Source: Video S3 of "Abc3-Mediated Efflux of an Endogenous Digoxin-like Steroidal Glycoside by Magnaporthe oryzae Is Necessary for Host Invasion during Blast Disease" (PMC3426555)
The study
The authors work on a transporter of the rice-blast fungus Magnaporthe oryzae and on a small compound, called ATS, purified from the infection structures of a mutant lacking it. They use fission yeast (Schizosaccharomyces pombe) as a test cell and ask what ATS, the plant drug digoxin, excess calcium or loss of the gene tef2 do to the actin cytoskeleton.

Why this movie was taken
It is the solvent control of that set. Wild-type S. pombe were given residual solvent without ATS; the stated treatment time for the treated strains is 6 h. Filamentous actin is labelled with GFP, through either GFP-CHD (the actin-binding domain of Rng2) or Lifeact-GFP; the paper does not say which is used here. Single panel, greyscale: brighter means more labelled F-actin. Spinning-disk confocal; z-stacks covering 4.5 µm in 0.5 µm steps, probably shown as maximum projections. Methods give one stack every 2 min over 2 h; the file has 49 frames, so the exact span is unsure. No clock or scale bar is visible in the frames supplied.

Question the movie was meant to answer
How is F-actin arranged in these cells, and how do its arrangement and the cells themselves change over time?

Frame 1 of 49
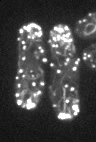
These are fission yeast, rod-shaped cells that grow only at their tips and divide across the middle, and their F-actin marks where they are growing. From other work, this actin forms three structures. Arp2/3-built cortical patches drive endocytosis, cables from the formin For3 are tracks along which myosin V carries secretory vesicles to the tips, and a ring nucleated by the formin Cdc12 constricts at division. All draw on a shared actin pool, so actin should move from tips to middle and back with the cell cycle. As the solvent control, this movie asks whether that cycle runs normally without ATS.

Both complete cells are now polarised at both ends, which suggests interphase after the switch to bipolar growth. Patches crowd each tip until they merge, with only scattered ones along the sides, and thin cables run lengthwise, the clearest reaching back from one tip of the right-hand cell. Neither cell has a distinct medial ring; the faint curved filaments near the middle of the left-hand cell are probably cables. A neighbouring cell contains an oval loop of F-actin, possibly a division ring seen obliquely, though the cell is cut off. Patches typically live well under a minute, so at 2-min sampling later frames will show the polarised pattern rather than individual patches.

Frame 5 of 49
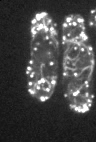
Both cells keep their actin at the growing tips while the cables beneath are continually rebuilt. In the left-hand cell, thick bundles reach back from the upper tip and change course between successive stacks, then give way to fainter cables by frame 5. This fits formins at the tip extending filaments that are then severed and disassembled, so tracks for secretion are renewed while polarity stays put.

The right-hand cell departs from this at frame 5: its middle, a smooth haze (probably the nucleus) with few filaments in frames 2-4, now holds curved and transverse filaments. This could be an early step of ring assembly at mitotic entry, but also cables passing around the nucleus; the filaments are spread out rather than gathered into one medial band, and one time point cannot decide. The change also looks more sudden than it may have been. Between frames 4 and 5 both cells shift together by about a fifth of a cell length, and patch signal falls by roughly 20-40% at every tip, so a pause in recording or a refocus may lie there.

The neighbour's loop is gone within a few frames, so it was probably a curled cable, since a division ring would normally persist for tens of minutes.

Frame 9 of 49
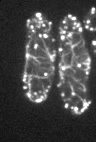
Both cells now seem to be building actin at their division sites, which strengthens the earlier suspicion of mitotic entry in the right-hand cell. There, transverse filaments recur at mid-length through frames 6-8, and at frame 9 F-actin is still concentrated at the cortex on both sides. The left-hand cell follows slightly later: filaments cross its middle from frame 7, form a strong bundle at frame 8, then splay at frame 9 around the same level.

In other work, Cdc12 at medial cortical nodes nucleates filaments that myosin II captures and pulls, with cofilin severing misplaced connections. That search-and-pull phase would explain filaments that keep rearranging while their location holds. Filaments also multiply away from the middle, covering roughly twice as much of each cell as in frames 1-4. Mitotic fission yeast are known to make such cables with Cdc12 and to pull some into the ring (PMC10005788, PMC7814194), so this mesh may be part of ring assembly rather than only For3 transport tracks. The label cannot tell the two formins apart, and neither cell has a compact ring yet.

Patches still occupy the tips, but with only about 50-70% of their signal in frames 1-4, so actin is shifting inward but the move is incomplete.

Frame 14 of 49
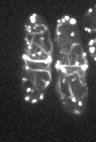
Both cells have gathered their medial filaments into a single contractile ring, which settles the question left open at frame 9: they were preparing to divide. The left-hand cell bundles a splayed mesh at frame 10 into one band by frame 12. The right-hand cell narrows from a broad mesh at frame 11, through separate strands, to one straight band at frame 13, so the left-hand cell compacted slightly first, although its medial filaments had seemed to appear later. This is what search-and-pull by Cdc12 and myosin II would produce, within about 10 min if stacks are 2 min apart. Both rings still span the full cell width, so constriction has not visibly begun.

Tip patches thin out by frames 13-14, especially at the lower ends, while the rings brighten, so bleaching alone cannot explain it; growth and endocytosis there are probably winding down. Long cables persist, some meeting the right-hand ring at frame 13, perhaps as filaments feeding into it. The left-hand cell's thinner second transverse filament is probably a cable.

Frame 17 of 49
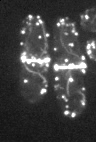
Both cells have entered the pause between ring assembly and constriction, and their rings are maturing. Each ring still spans nearly the full cell width, with no measurable shortening through frame 17, but it has become thicker and lumpier as patches collect along it and just to either side. In other work, the ring waits like this until anaphase is complete while it recruits septum-building machinery, and endocytic patches there recycle membrane and wall enzymes. Saturated signal hides how much of the thickening is ring and how much is merged patches.

The surrounding cable mesh, still extensive at frame 15, is reduced to a few long cables by frame 17. Its loss just as the rings fill in would fit mitotic cables having been drawn into them, as Cdc12-built cables are in other work (PMC10005788), although disassembly would look the same. The cables that remain run to or near the rings and may bring vesicles to the division site. The left-hand cell's second transverse filament bent into a network and was gone by frame 16, so it was a cable.

The tips keep some patches, but their summed signal is now only about a quarter to two-fifths of that in frames 1-4, and the left-hand cell's lower tip is nearly bare at frame 17. Growth and endocytosis there are therefore probably turned down rather than off.

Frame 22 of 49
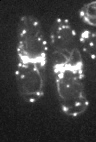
Both rings are now beginning to close, while the cells commit endocytosis to the division site. After holding its full span through about frame 18, the bright core of each medial band shortens by roughly 20% by frame 22, at a similar pace in the two cells, as expected when myosin II starts to constrict the ring. The pause at full width therefore lasted about 10-12 min at 2 min per stack. Patches pile up on and beside each band until, by frames 21-22, it is thick and ragged with more patches along the adjoining cortex. This fits Arp2/3-driven membrane recycling around a septum probably beginning to form, though the septum itself is unlabelled and merged patches blur the ring's exact edge.

The mitotic cable mesh is almost gone at frames 19-21, the emptiest the cytoplasm has been. New cables then start at the division site: a hairpin reaches down from the right-hand ring at frame 21, and several cables fan upward from it at frame 22. For3 is known to relocate there, so it may be building tracks that deliver vesicles to the septum.

Tip patches continue to thin. The left-hand cell's lower tip regains a short row of patches at frame 18, but its total signal stays low.

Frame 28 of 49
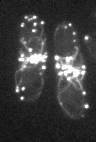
Both rings go on constricting, in step with each other. The bright core of the left-hand band narrows to about two-thirds of its full span by frame 26, breaks up at its edges into separate patches, and spans about half the cell width at frame 28. The right-hand core is also at about two-thirds by frame 26, and by frames 27-28 it is an oblique central cluster about half its original span or slightly less. The shortening that began around frames 19-22 was thus the start of closure, and neither cell clearly leads.

The patches left at the cortex outside each core are what Arp2/3-driven endocytosis would leave behind an inward-growing septum. Those patches keep the whole actin-rich zone wide, so the core is a better guide to the ring than the band's full extent; no septum or membrane marker confirms closure.

Cables return after their low point and radiate from the division site into both halves of each cell, bending into hooks and loops and changing between stacks, probably as For3-built tracks for wall-synthesis cargo. Tip patches fluctuate at a low level, lowest at the left-hand cell's upper tip at frame 23 and at the right-hand cell's at frame 27, but never vanish from the cell ends altogether, so the tips have not fully surrendered their actin.

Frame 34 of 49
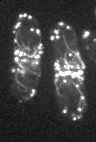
Both cells have probably finished closing their rings, and each now holds two daughters that organise actin separately on either side of a new septum. The left-hand cell's dense core breaks up at frame 29, becomes crossing bundles at frame 30 and has gone by frame 31; the right-hand cell's shrinks to a small central cluster at frame 30, then disperses, so the left-hand cell finishes only slightly ahead. Patches then sort into two facing layers with a dark gap between, as expected if each daughter runs endocytosis at its new end while the unlabelled septum separates them. The right-hand cell's straight, bright row at frame 34 is therefore probably one daughter's patch layer, not a re-formed ring.

From the first narrowing around frames 19-20 to loss of the core takes about 22 min at 2 min per stack. In wild-type cells followed with a myosin light-chain marker at 25 °C, constriction took 20 ± 3 min (PMC6446504), so these solvent-treated cells constrict at a normal pace if the frame interval is right.

Patches also gather repeatedly at the old ends from frame 31, suggesting polarised growth may be resuming there, though neither cell has measurably lengthened. Cables loop within each half, and the daughters remain attached.

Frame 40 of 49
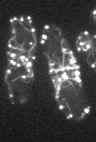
Both divided cells remain in the stage between ring closure and separation, with each pair of daughters still joined and sending much of its actin to the new septum. Two patch layers keep facing each other across a narrow dark gap, clearest in the right-hand pair at frames 36 and 38, which supports reading frame 34's bright row as one daughter's layer. No compact ring returns. Endocytosis there probably balances the delivery of wall enzymes; in other work, daughters complete secondary septa before glucanases dissolve the primary septum between them.

Cables are rebuilt within each daughter, often arising near the septum: broad bundles in the left-hand pair's upper daughter at frames 35-36, then arches and loops in the right-hand pair. Probably For3 builds them there.

Old-end recovery is uneven. Most old ends keep patches, but the left-hand pair's lower end fills at frames 35-36 and is sparse again by frames 38-40. Without clear elongation, my suggestion that tip growth was resuming remains unproven.

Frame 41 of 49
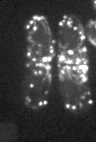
Both pairs of daughters are still joined, with endocytosis concentrated on the two sides of each new septum. The clearest evidence is in the right-hand pair, where a sharp, straight dark line now separates two dense patch layers across almost the full cell width; the left-hand pair shows a looser version. This supports a completed partition with secondary wall still being laid down, though the wall is unlabelled.

The cells have also jumped and rotated, the right-hand pair more than the left. Fission yeast cannot crawl, so they were probably displaced in the mount, perhaps across a gap in recording. Each pair moved as one unit without bending at the septum, so the daughters remain firmly attached.

Patches are more numerous at the right-hand pair's upper old end and have returned to the left-hand pair's lower end. That could be renewed polarisation, but the altered tilt and focus could also reveal them, and neither pair has clearly lengthened.

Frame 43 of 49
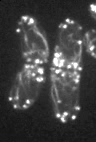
The left-hand pair is probably beginning to separate. Its daughters were nearly in line at frame 41, the lower one swings aside at frame 42, and by frame 43 they meet at a clear angle, bending at the septum. In other work, glucanases dissolve the primary septum and surrounding wall, and turgor bulges the new ends apart; if one side gives way first, the daughters hinge on the other. The outer side of the bend, facing the right-hand pair, is the likelier break. Further shifting in the mount could also have flexed the joint, and the wall is unlabelled, but the right-hand pair stays straight. The left-hand pair also led in ring closure.

Both pairs keep patches at the new ends, so wall remodelling there probably continues. Old ends also hold patches, and long cables now link the two ends of several daughters, consistent with renewed transport. The right-hand pair looks about 10% longer, too fast for tip growth, so changed tilt is likelier.

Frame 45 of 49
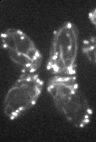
Both pairs are now separating, with the right-hand pair following the left by one or two frames. The left-hand pair's bend roughly doubles, its new ends round up, and the daughters touch over a narrower neck. The right-hand pair, straight at frame 43, hinges at its septum by frame 44. By frame 45 its dark gap is a wedge, wider on the side facing the left-hand pair, so the wall there has probably given way first. The two pairs bend in opposite directions, which favours wall dissolution and turgor over a shared shift in the mount, although nearby cells could steer the swing. Each pair remains in contact.

Endocytic patches still line the new ends, probably supporting wall remodelling as they reshape. Long cables run from the new end through the right-hand pair's upper daughter, and below its septum a fan at frame 44 is followed by an arch, so formin-built tracks still turn over there. Old ends keep patches in varying numbers, so neither end has taken over as the sole growth site.

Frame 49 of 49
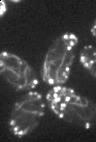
Both pairs are completing separation, and their new ends are changing from flat division faces into rounded tips, as expected when turgor pushes out wall no longer held by the septum. The right-hand pair's lower daughter rounds first, by frames 46-47, and swings further aside. The left-hand pair also folds further, and by frame 49 a dark gap lies between its daughters. All four remain close together, and without a wall marker a last connection cannot be excluded.

Actin has not simply returned to the old ends. The right-hand lower daughter keeps a dense cap of endocytic patches on its new end, probably for continued wall remodelling. Its sister's new end is packed at frame 48 but sparse at frame 49, when patches cluster at its old end. Newborn fission yeast normally grow first from the old end, but one frame cannot establish that switch. That sister's cables change from a thick bundle to an arch to lengthwise strands, so they are still turning over.

These control cells thus moved actin from tips to ring to new ends and divided, without visible arrest.

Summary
Fission yeast send a shared actin pool wherever wall must be built: Arp2/3 patches drive endocytosis, formin cables carry secretory cargo, and a ring divides the cell. Times assume 2 min per stack. At frame 1, patches crowded both tips of two polarised cells. From about frames 5-9 (8-16 min), filaments gathered at mid-cell and multiplied elsewhere, and by frames 12-14 (22-26 min) each cell had a compact ring. The rings held full width until about frame 18 (34 min) while patches collected beside them and the surrounding mesh faded. Both then narrowed together from frames 19-20 (36-38 min), were at roughly half span by frame 28 (54 min), and dispersed around frames 30-31 (about 1 h), so closure took about 22 min. Patches then lined both faces of a presumed septum, clearest at frame 41 in the right-hand pair. The left-hand pair hinged from frames 42-43 and the right-hand pair from frames 44-45 (82-88 min), and new ends rounded by frame 49 (96 min). Cables were rebuilt throughout. Jumps at frames 5 and 41 could hide recording gaps, making times across them less certain; the ring stages lie between them.

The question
F-actin forms tip patches, lengthwise cables and, during division, a medial ring. It shifts from tips (frame 1) to ring (frame 14), constricting core (frame 28), two septal layers (frame 41) and finally new and old ends (frame 49). Each rod-shaped cell becomes two daughters that are separating. The movie answers the question clearly for this sequence. Constriction can be timed from the bright core, and its length fits wild-type cells (20 ± 3 min, PMC6446504), but merged, saturated patches hide the ring's exact edge. Septation and complete separation are only partly answered, because wall and membrane are unlabelled. Only two complete cells were followed, so they show that solvent-treated cells can divide, not how often they do.

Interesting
First, old-end patch signal fell to about a third of its starting level by frames 15-17, yet patches persisted through division (frames 14 and 28), so endocytosis may never fully leave the tips. I am fairly sure of their presence, less of their purpose. Counting fimbrin-labelled patches, with a spindle-pole marker for mitotic stage and FM4-64 for uptake, would test this.

Second, filaments away from the middle roughly doubled while the rings assembled (frames 6-14), some met or approached the rings at frames 13-17, and the mesh was nearly gone by frames 19-21. Cdc12-built mitotic cables are known to be pulled into the ring (PMC10005788), which would fit; they could also just disassemble or deliver vesicles, and projection could make them only seem to meet. I am fairly sure of the rise and fall, unsure of their fate. Fast volumetric imaging with a myosin II ring marker, in wild-type, *for3Δ* and *cdc12* mutant cells, could distinguish these.

Third, the right-hand sisters differed at frame 49: the lower kept a dense new-end cap while the upper's patches favoured its old end. Unequal wall repair or delayed repolarisation might explain this. Confidence is low, since patches fluctuate. Tracking many sister pairs with a wall stain and measuring growth at each end would test it.

